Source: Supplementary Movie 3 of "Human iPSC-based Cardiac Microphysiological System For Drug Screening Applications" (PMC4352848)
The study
The authors build a small PDMS-on-glass microfluidic device, load it with cardiomyocytes differentiated from human induced pluripotent stem cells (day 15-20 of differentiation), and test it as a platform for drug screening.

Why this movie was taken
It is part of the basic description of the tissue in the device, with no drug and no external stimulation, in serum-free medium. It is a single-panel grey-scale transmitted-light view (apparently bright field), with no fluorescent marker. The cells lie in the central cell chamber. Media channels (30-40 µm wide) run on either side, joined to the chamber by arrays of 2 µm wide microchannels, the rows of fine bars along its two edges; these let nutrients reach the cells while shielding them from flow. The exact cell line, tissue age and frame interval of this movie are not stated (drug-test movies were taken at 10-20 frames per second). No clock or scale bar is visible in the frames supplied.

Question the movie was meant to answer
What does the tissue do when left unstimulated, does any part of it move, and if so where, in what direction and with what timing?

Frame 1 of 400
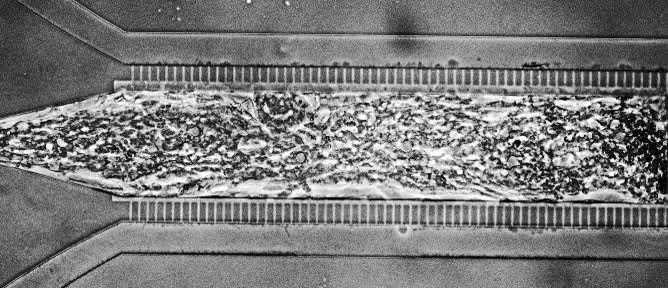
The human iPSC-derived cardiomyocytes have packed into a continuous strip of tissue that fills the cell chamber from wall to wall and into its tapered end, so cells are close enough to couple electrically and mechanically. Much of the texture runs along the chamber's long axis, suggesting that confinement has aligned many cells. Smoother, elongated material along the walls is probably spread cells, possibly non-myocytes, and the denser end away from the taper is probably thicker tissue. A few rounded bodies could be poorly attached or dying cells. The media channels look free of tissue, as expected if the 2 µm microchannels let nutrients diffuse in while keeping cells in and flow out.

Cardiomyocytes at this immature stage typically depolarize on their own, through pacemaker currents, spontaneous calcium release and weak stabilizing potassium current. Gap junctions spread each action potential; calcium entry triggers release from the sarcoplasmic reticulum, sarcomeres shorten, and calcium removal lets them relax.

Without pacing or drug, the movie asks whether this tissue beats by itself, as one unit or in patches, and along which axis. One still frame cannot show whether the tissue is resting or contracting, so it serves only as the reference position.

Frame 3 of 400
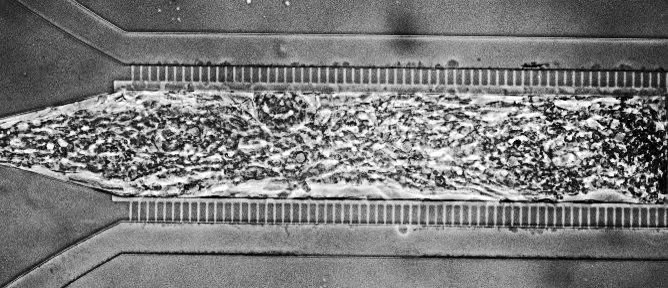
The cardiomyocytes have begun to move without any stimulus, most probably the start of a spontaneous beat. Tissue is nearly unchanged from frame 1 to frame 2, then by frame 3 cells shift through the taper and mid-chamber and, more weakly, into the near part of the dense end, while the microchannels and walls stay fixed and sharp. That argues against stage drift or refocusing. So many cells moving in one frame step suggests coupled excitation rather than crawling. Underneath, calcium entry and release probably drive sarcomere shortening.

Displacements are small: two bright bodies in the taper shift by about a tenth of their spacing from the tip's cut edge or less, toward the chamber's middle. Cells at the taper's base move obliquely the other way, so tissue gathers between them, and mid-chamber cells near opposite walls slide in opposite directions. The strip is therefore being pulled toward local sites of shortening, not carried along whole. The dense end moves least, perhaps because it is thicker, stiffer or contracts weakly. Relaxation from an earlier beat remains possible until the tissue is seen to return.

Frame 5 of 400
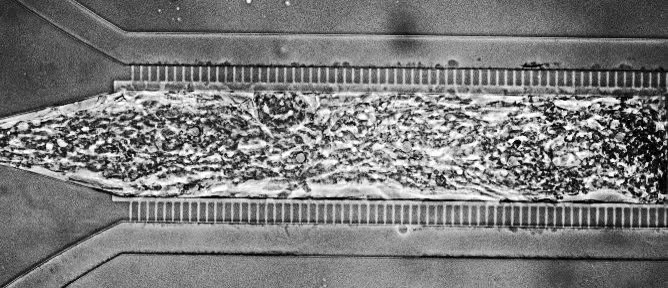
The cardiomyocytes have let go of their shortening. The two bright bodies in the taper are still displaced toward the chamber's middle at frame 4, already easing, then slip back toward the tip by frame 5 along the same long axis. This out-and-back sequence favours a spontaneous twitch over crawling or drift, and it weakens the earlier alternative that frame 3 was relaxation. One reversal does not yet prove a full beat cycle.

Underneath, SERCA is probably returning calcium to the sarcoplasmic reticulum while Na/Ca exchange extrudes the rest, so cross-bridges detach and stretched neighbours and matrix pull the cells back.

Motion is uneven. Many mid-chamber cells travelled nearly as far as the taper's and return with them, but the rounded body mid-chamber moved only about a third as far, mostly across the strip. The near part of the dense end shifted faintly and its far edge not measurably. Such places may be held by opposing pulls, anchored or weakly contractile, so little movement does not show that they are electrically silent.

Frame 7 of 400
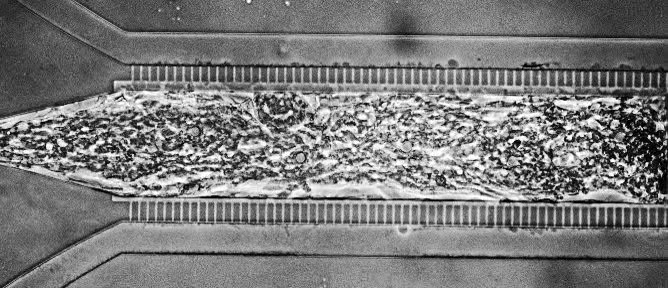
The cardiomyocytes have come to rest, most likely the quiet interval after the twitch. The two bright bodies in the taper stay where they settled at frame 5, and texture there and mid-chamber changes little more than frame-to-frame flicker. Holding this position after the out-and-back movement strengthens the reading of a completed contraction and relaxation. Creep cannot have produced that movement, although a creep too slow to show over a few frames is not excluded.

Underneath, cytosolic calcium has probably fallen low enough that few cross-bridges cycle, while pacemaker currents or spontaneous calcium release may be slowly carrying some cells toward threshold. That electrical drift would be invisible in transmitted light.

Visible shortening and return occupied only about frames 3 to 5. This would be a few tenths of a second at the drug-test frame rate, but this movie's rate is unknown. A second, similar twitch is needed before calling the beating rhythmic.

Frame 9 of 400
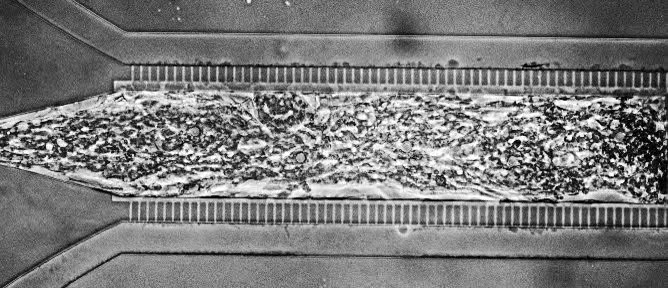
The cardiomyocytes are still at rest, and no second twitch has begun. In the taper, the two bright bodies keep their places through frame 9, and the rounded bodies mid-chamber and the dense far end hold theirs too, with texture changing no more than flicker between neighbouring frames.

The quiet period since the return at frame 5 has therefore lasted at least as long as the visible twitch. A pause of this kind fits brief contractions separated by diastole better than continuous, disorganized quivering, though one twitch cannot establish a rhythm. The pause is shared: the near part of the dense end, which shifted faintly around frames 3 and 4, is quiet along with the taper and shows no separate beat of its own. That fits one excitation reaching most of the strip, although the dense cells could also be tugged passively by their neighbours.

During this pause, sodium and calcium channels are probably recovering from inactivation and the sarcoplasmic reticulum is probably refilling, while pacemaking cells drift toward threshold.

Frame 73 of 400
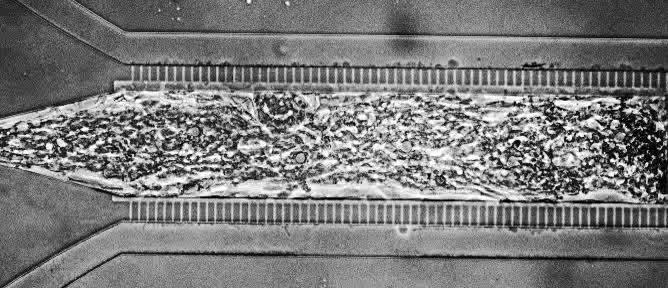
The cardiomyocytes are beating spontaneously and regularly, and have relaxed again. Eight more twitches follow frame 9, one about every eight frames, so recurrent beating with a distinct diastole is now established. In the last of them, the two bright bodies in the taper are at rest at frame 65, move toward the chamber's middle over 66 and 67, return partly by 68 and fully by about 69, then stay still through 73. Direction, size and brevity match the first twitch.

Mid-chamber cells and, weakly, the near part of the dense end move in the same beats, so a recurrent pacemaker probably recruits one coupled strip each time. Its site cannot be located here. The far edge of the dense end hardly moves, so stronger anchorage or weaker shortening there remains plausible.

The tissue returns almost to its place at frame 9. The bodies' resting position lies slightly nearer the tip, by roughly a sixth of one stroke, opposite to the pull of the beat and while the device stays fixed. That could be slow sliding or stretch of the tissue, and it is too small to judge from this interval alone.

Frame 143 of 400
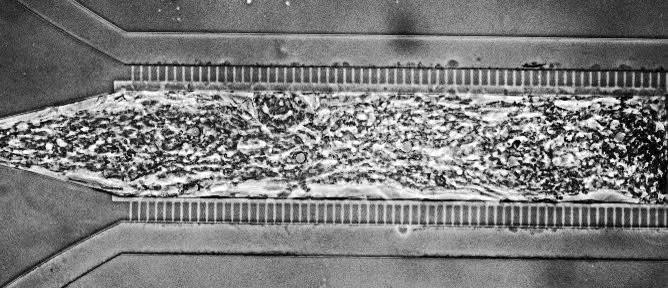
The cardiomyocytes keep beating spontaneously, with nine more twitches since frame 73 and a cycle slightly under eight frames. In the latest, the two bright bodies in the taper rest through frame 136, are fully displaced toward the chamber's middle at 137, are about halfway back at 138, settle by about 139 and stay put through 143. The abrupt appearance at 137 need not mean a faster twitch, because sampling a brief contraction at a different phase would look the same.

No beat is skipped and the twitch has not weakened, so each beat's calcium entry and release are probably balanced by SERCA uptake and Na/Ca exchange. Bodies in the taper move lengthwise, consistent with aligned cells, while mid-chamber cells near opposite walls slide in opposite directions in the same beat. The near part of the dense end again moves faintly with them.

The tissue is not returning to exactly the same place: the resting bodies have edged farther toward the tip, now about a quarter to a third of a stroke from where they lay at frame 9. The creep is slow and there is no visible detachment.

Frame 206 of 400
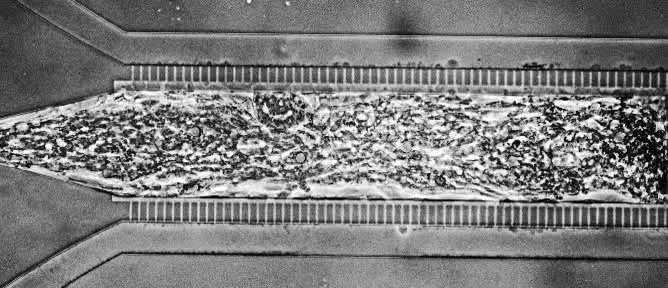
The cardiomyocytes are still beating spontaneously, with eight more twitches since frame 143 at the same cycle of just under eight frames and none missed, which suggests a steady pacemaker. In the taper, the two bright bodies rest at frame 198, move toward the chamber's middle over 199 and 200, are partly back at 201 and at rest by 202. They then lie still through 206, just before the next beat is due.

In this beat shortening and return each take about two frames, so any slower relaxation is below what one coarsely sampled twitch can show. Calcium removal by SERCA and Na/Ca exchange, helped by elastic recoil, must still finish well before the next beat.

The beat remains shared along the strip: mid-chamber cells and the near part of the dense end shift in the same frames, the dense cells by much less. The persistent regional difference suggests anchorage or weak shortening there. Meanwhile the resting bodies have crept farther toward the tip, close to half a stroke since frame 9, so the tissue is slowly changing position between beats although no cell is seen to detach.

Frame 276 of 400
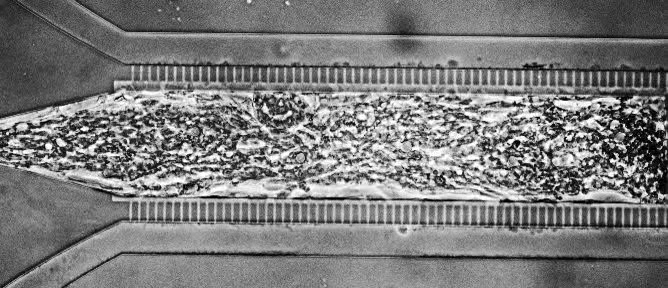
The cardiomyocytes keep beating unprompted: nine more twitches since frame 206, still one every eight frames or slightly less. In the taper, the two bright bodies rest through frame 269, shift toward the chamber's middle by 270, hold through 271, slip most of the way back by 272 and are settled by about 273. The excursion matches earlier beats, so contraction shows no weakening.

Such regularity would suit one dominant pacemaker driving coupled cells, probably through pacemaker current and spontaneous calcium release. Shortening within one frame step and return over two hint that calcium release outpaces its removal, though sampling is coarse. Mid-chamber cells and the near part of the dense end move in the same frames, while the far edge of the dense end stays nearly still, so its calcium activity remains unknown.

The quiet interval is stable over a single cycle, but the resting bodies continue to edge toward the tip, by a little over half a stroke since frame 9. Because this is opposite to the bodies' movement in each beat, it does not look like incomplete relaxation there. Slow sliding, stretch of the strip or a small pressure difference along the chamber could each cause it.

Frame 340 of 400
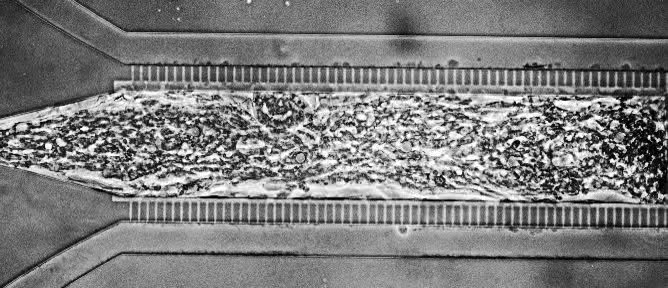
The cardiomyocytes are still beating unprompted, with eight more twitches since frame 276. In the taper, the two bright bodies are at rest at frame 332, begin moving toward the chamber's middle at 333, peak at 334, remain partly displaced at 335 and are back by 336. They then stay put through 340. The stroke is as large as at the start, which suggests that calcium cycling and energy supply still keep pace with the beating, probably helped by nutrients diffusing through the microchannels.

The beats since frame 271 follow one another at just under eight frames, with no skipped or extra beat. Here shortening and return each take about two frames, so this beat does not clearly show slower relaxation. Mid-chamber cells and, faintly, the near part of the dense end move in step with the taper.

The resting bodies have now crept toward the tip by about three quarters of a stroke since frame 9, while the device has not moved. The tissue is therefore sliding or stretching slowly underneath an unchanged beat, without visible detachment.

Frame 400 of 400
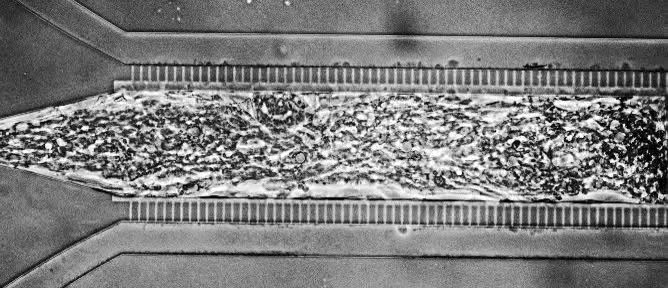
The cardiomyocytes are still beating spontaneously as the movie ends, and frame 400 catches them finishing one more relaxation. In the taper, the two bright bodies lie still from frame 393 to 397, shift toward the chamber's middle at 398, hold at 399 and are mostly back by 400, while the chamber walls stay fixed. Cells at the taper's shoulder, mid-chamber and, weakly, the near part of the dense end move in the same frames, so the strip probably shortens as one gap-junction-coupled unit.

The long rest before a brief stroke fits slow drift to threshold in a pacemaking cell, then rapid calcium release and prompt removal. Eight beats fill the 65 frames since the peak at 334. Their cycle is just over eight frames, slightly longer than before, with one longer interval between the beats near 350 and 359. The pacemaker's timing therefore varies a little.

The stroke is undiminished, but the bodies now rest almost a full stroke nearer the tip than at frame 9. The far edge of the dense end shows no clear beat displacement, leaving its activity and the pacemaker's site unresolved.

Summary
The cardiomyocytes form an aligned, probably gap-junction-coupled strip that beats without stimulation. Spontaneous depolarization in a pacemaking cell probably spreads, triggers calcium release and shortens sarcomeres; calcium removal and elastic recoil then restore length. These molecular steps are inferred, not seen; low inward-rectifier potassium current and pacemaker current are known contributors to spontaneous beating in such cells (PMC6990378). The movie holds 51 twitches, one about every 7.9 frames, with none skipped. Each takes roughly three and a half frames, leaving a rest of more than half the cycle. The taper's bright bodies move about 1 to 1.5 µm, scaled from the 30–40 µm media channels, and the stroke does not fade. Pooled over all beats, return is slightly slower than shortening (about 1.3 against 0.9 frames), which single twitches cannot show. Between beats the resting tissue creeps slowly toward the tip, by about one stroke over the whole movie in the taper, while the device stays fixed.

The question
The unstimulated tissue clearly moves: it twitches spontaneously, repeatedly and regularly. Movement is largest in the taper, its shoulder and much of mid-chamber, falls to about a quarter of that in the near part of the dense end, and is not clear at its far edge. It is mainly lengthwise, but not in one direction. The taper's tip moves toward mid-chamber while cells at the taper's base move obliquely back, and mid-chamber cells near opposite walls slide in opposite directions, so tissue is drawn toward local sites of shortening. Most regions start within about a fifth of a frame of one another; one weakly moving patch at the edge of the dense end trails by most of a frame. At the drug-test rate of 10–20 frames per second the rhythm would be roughly 75–150 beats per minute, but this movie's rate is unknown. Still unresolved are where excitation starts and whether the dense end contracts or is only pulled.

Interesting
The rounded body mid-chamber and the dense end move little while cells around the rounded body move as far as the taper's. Opposing pulls probably hold the rounded body; the dense end may be stiffer, firmly anchored or weakly contractile. I am confident of the difference, not its cause. Calcium imaging with displacement mapping would separate silence from restraint.

Near-simultaneous beating with little variation in interval (about 7.5 to 8.7 frames, slightly longer at the end) suggests one dominant pacemaker driving coupled cells. Confidence is high for regularity and shared timing, low for a single source. Fast voltage imaging could locate it; a gap-junction blocker such as carbenoxolone, or pacemaker-current block with ivabradine, could test coupling and mechanism.

The slow creep toward the tip runs throughout the movie and is smallest at the dense end. It opposes the taper's beat movement, so it does not look like failing relaxation there. Slow sliding, viscoelastic stretch or a small pressure difference along the chamber are possible. Confidence is high that it occurs, low about why. Longer recordings with pressure balanced, with and without a myosin inhibitor, would test it.

